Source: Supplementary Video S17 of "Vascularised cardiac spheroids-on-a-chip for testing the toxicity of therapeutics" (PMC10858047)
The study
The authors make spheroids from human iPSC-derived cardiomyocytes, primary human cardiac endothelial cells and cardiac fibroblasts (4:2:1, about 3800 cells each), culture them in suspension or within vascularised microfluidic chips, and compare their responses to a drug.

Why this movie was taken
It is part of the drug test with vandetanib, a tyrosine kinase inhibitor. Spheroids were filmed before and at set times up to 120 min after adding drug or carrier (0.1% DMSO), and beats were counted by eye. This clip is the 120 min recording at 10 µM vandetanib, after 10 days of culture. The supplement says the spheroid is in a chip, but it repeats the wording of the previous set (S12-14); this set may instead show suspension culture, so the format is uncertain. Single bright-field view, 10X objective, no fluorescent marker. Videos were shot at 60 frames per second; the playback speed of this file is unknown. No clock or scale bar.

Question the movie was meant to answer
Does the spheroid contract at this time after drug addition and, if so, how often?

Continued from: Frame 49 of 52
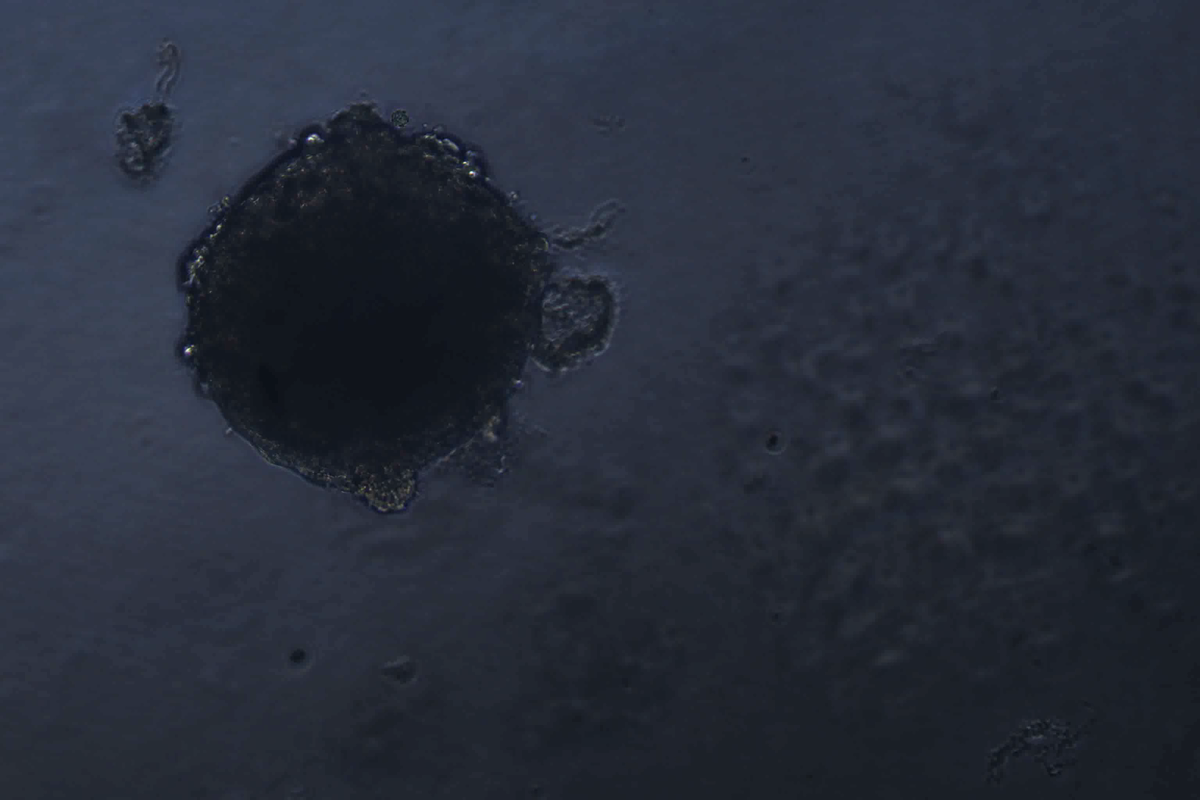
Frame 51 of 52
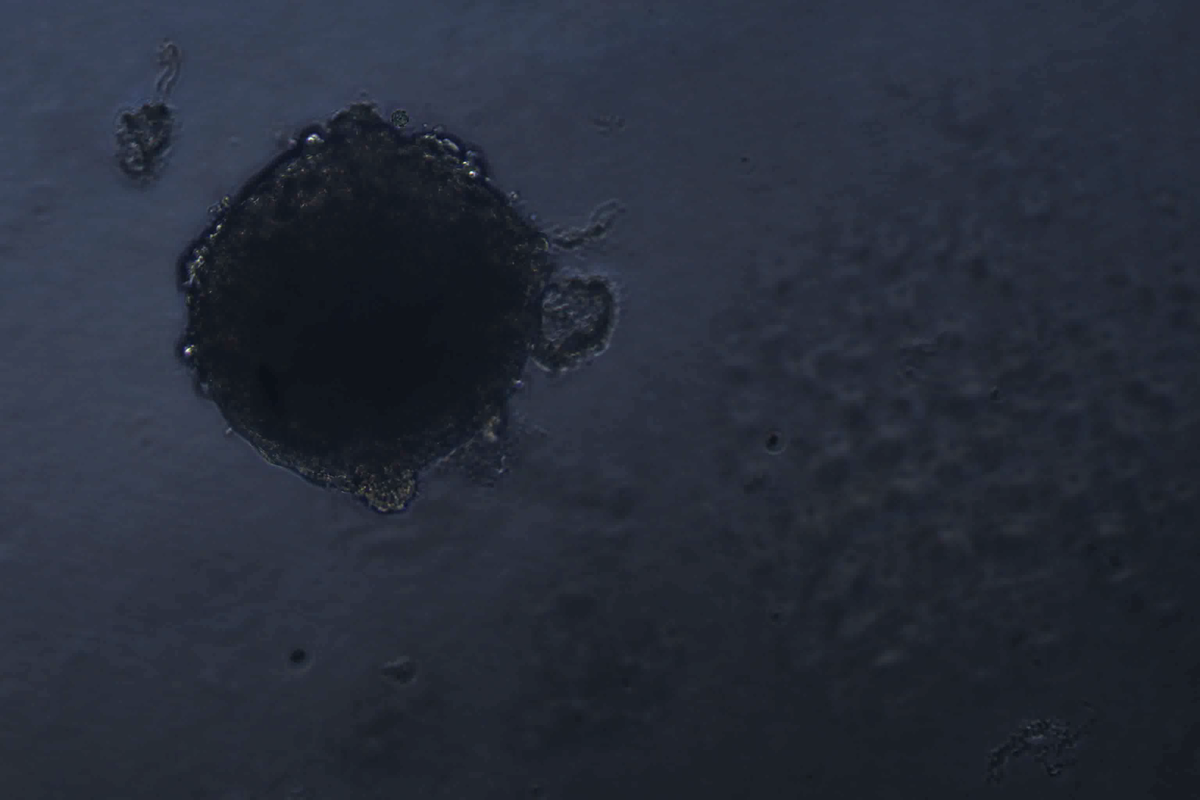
The spheroid ends almost the whole clip without a visible beat: over these last frames its cardiomyocytes again fail to pull the thin rim, the bright surface cell or the granular lobe inward relative to the loose cells nearby.

The movie's answer is therefore zero visible contractions at 120 min in 10 µM vandetanib, over a stretch that held about five beats before the drug and four at 3 min. That favours arrest, or a rhythm slowed below about a fifth of the pre-drug rate, over an ordinary rest. The carrier spheroid still beats at 120 min, so a drug effect is likely, though one spheroid cannot prove it. Block of cardiomyocyte ion channels is a plausible cause, because it acts within minutes and need not break the tissue apart. Loss of VEGFR2 or EGFR signalling could also weaken endothelial support or cell survival, probably more slowly; in other human iPSC-cardiomyocytes, 3 µM vandetanib gave afterdepolarisation-like events at 2 h, and quiescence from 24 h with toxicity at that dose (PMC10364322). The cohesive outline fits a functional arrest but does not exclude injury inside the opaque core. Beating that returned after drug washout would favour reversible block over cell death.

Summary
The spheroid combines iPSC-derived cardiomyocytes with cardiac endothelial cells and fibroblasts. In such tissues, an action potential typically spreads through gap junctions, calcium entry triggers further calcium release, and myosin shortens the cells together. Repolarising currents then reset the tissue. In other human iPSC-cardiomyocytes, vandetanib half-blocks hERG at about 1 µM and sodium current at about 3 µM; calcium current in rat myocytes needs about 33 µM (PMC5891061). At 10 µM it could therefore disturb rhythm or stop excitation, with calcium entry the lesser target.

At 120 min in 10 µM drug, the cardiomyocytes produced no visible contraction from the first frame to the last. The rim, granular lobe, side lobe and strand kept their positions relative to one another and to the detached clump. The tissue showed no local twitch, gradual tightening or relaxation, and it stayed cohesive. The recordings named as the same series do beat: about every 9 frames before the drug and about every 12 frames at 3 min, roughly a quarter slower. A carrier spheroid in suspension still beats about every 8 frames at 120 min. At 60 frames per second these rhythms would be 300 to 460 beats per minute, which is not plausible, so the saved frames must lie further apart. If the pre-drug rate was near 60 per minute, this clip lasts about 5 s; even at 180 per minute it lasts nearly 2 s.

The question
The spheroid makes zero visible contractions, in a clip that would have held five or more beats at the pre-drug pace, four at the 3 min pace and six at the carrier pace. This assumes the files share a frame rate, which their matching pattern of repeated frames supports. A steady visible rhythm, if any, must be slower than about a fifth of the pre-drug rate. Rim movement of about 0.3% of the spheroid's radius would have been noticed, whereas beats in the earlier recordings shift parts of the rim by around 2%. An ordinary rest between beats is therefore unlikely. Arrest, very slow or intermittent beating, and excitation with too little force to move the rim remain possible.

The carrier control makes vandetanib the likely cause, but one spheroid per condition is weak evidence, and the recordings may not show the same spheroid. Block of hERG can hold such cells too depolarised to fire: E-4031 made 13 of 21 human iPSC-cardiomyocyte clusters inexcitable (PMC3396384). Reduced sodium current could add to this. The movie shows neither voltage nor calcium. A recording of at least 30 s, then washout, would test arrest and its reversibility.

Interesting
First, granular lobes, a strand and a dense-bordered side lobe project from the spheroid, and a similar clump lies free. The carrier spheroid at 120 min carries even more such clumps and strands, so they are not specific to vandetanib. They could be dying cells being shed, matrix-bound debris or incompletely incorporated aggregates; I have low confidence in any one origin. Live/dead staining and lineage markers would separate these.

Second, the core is opaque whereas parts of the lower rim are thin and translucent. The rim could be a surface layer of fibroblasts or endothelial cells, and the deep core may be short of oxygen; thickness alone also explains the darkness. Confidence is low. Sections stained for CD31, vimentin, troponin T, cleaved caspase-3 and a hypoxia probe would test both ideas.

Third, no vessel-like network or sprout visibly joins the spheroid. The compact, smooth-edged body with free clumps resembles the carrier spheroid recorded in suspension, and not the spread, irregular spheroid in the chip recording at 120 min with vandetanib, which appears to keep moving rhythmically. This favours suspension culture for this clip with moderate confidence. If so, a spheroid in the chip may have kept beating where this one stopped, perhaps because less drug reached it or the surrounding cells and gel protected it. Measuring drug concentration at the spheroid, and matched repeats in both formats, would test this.

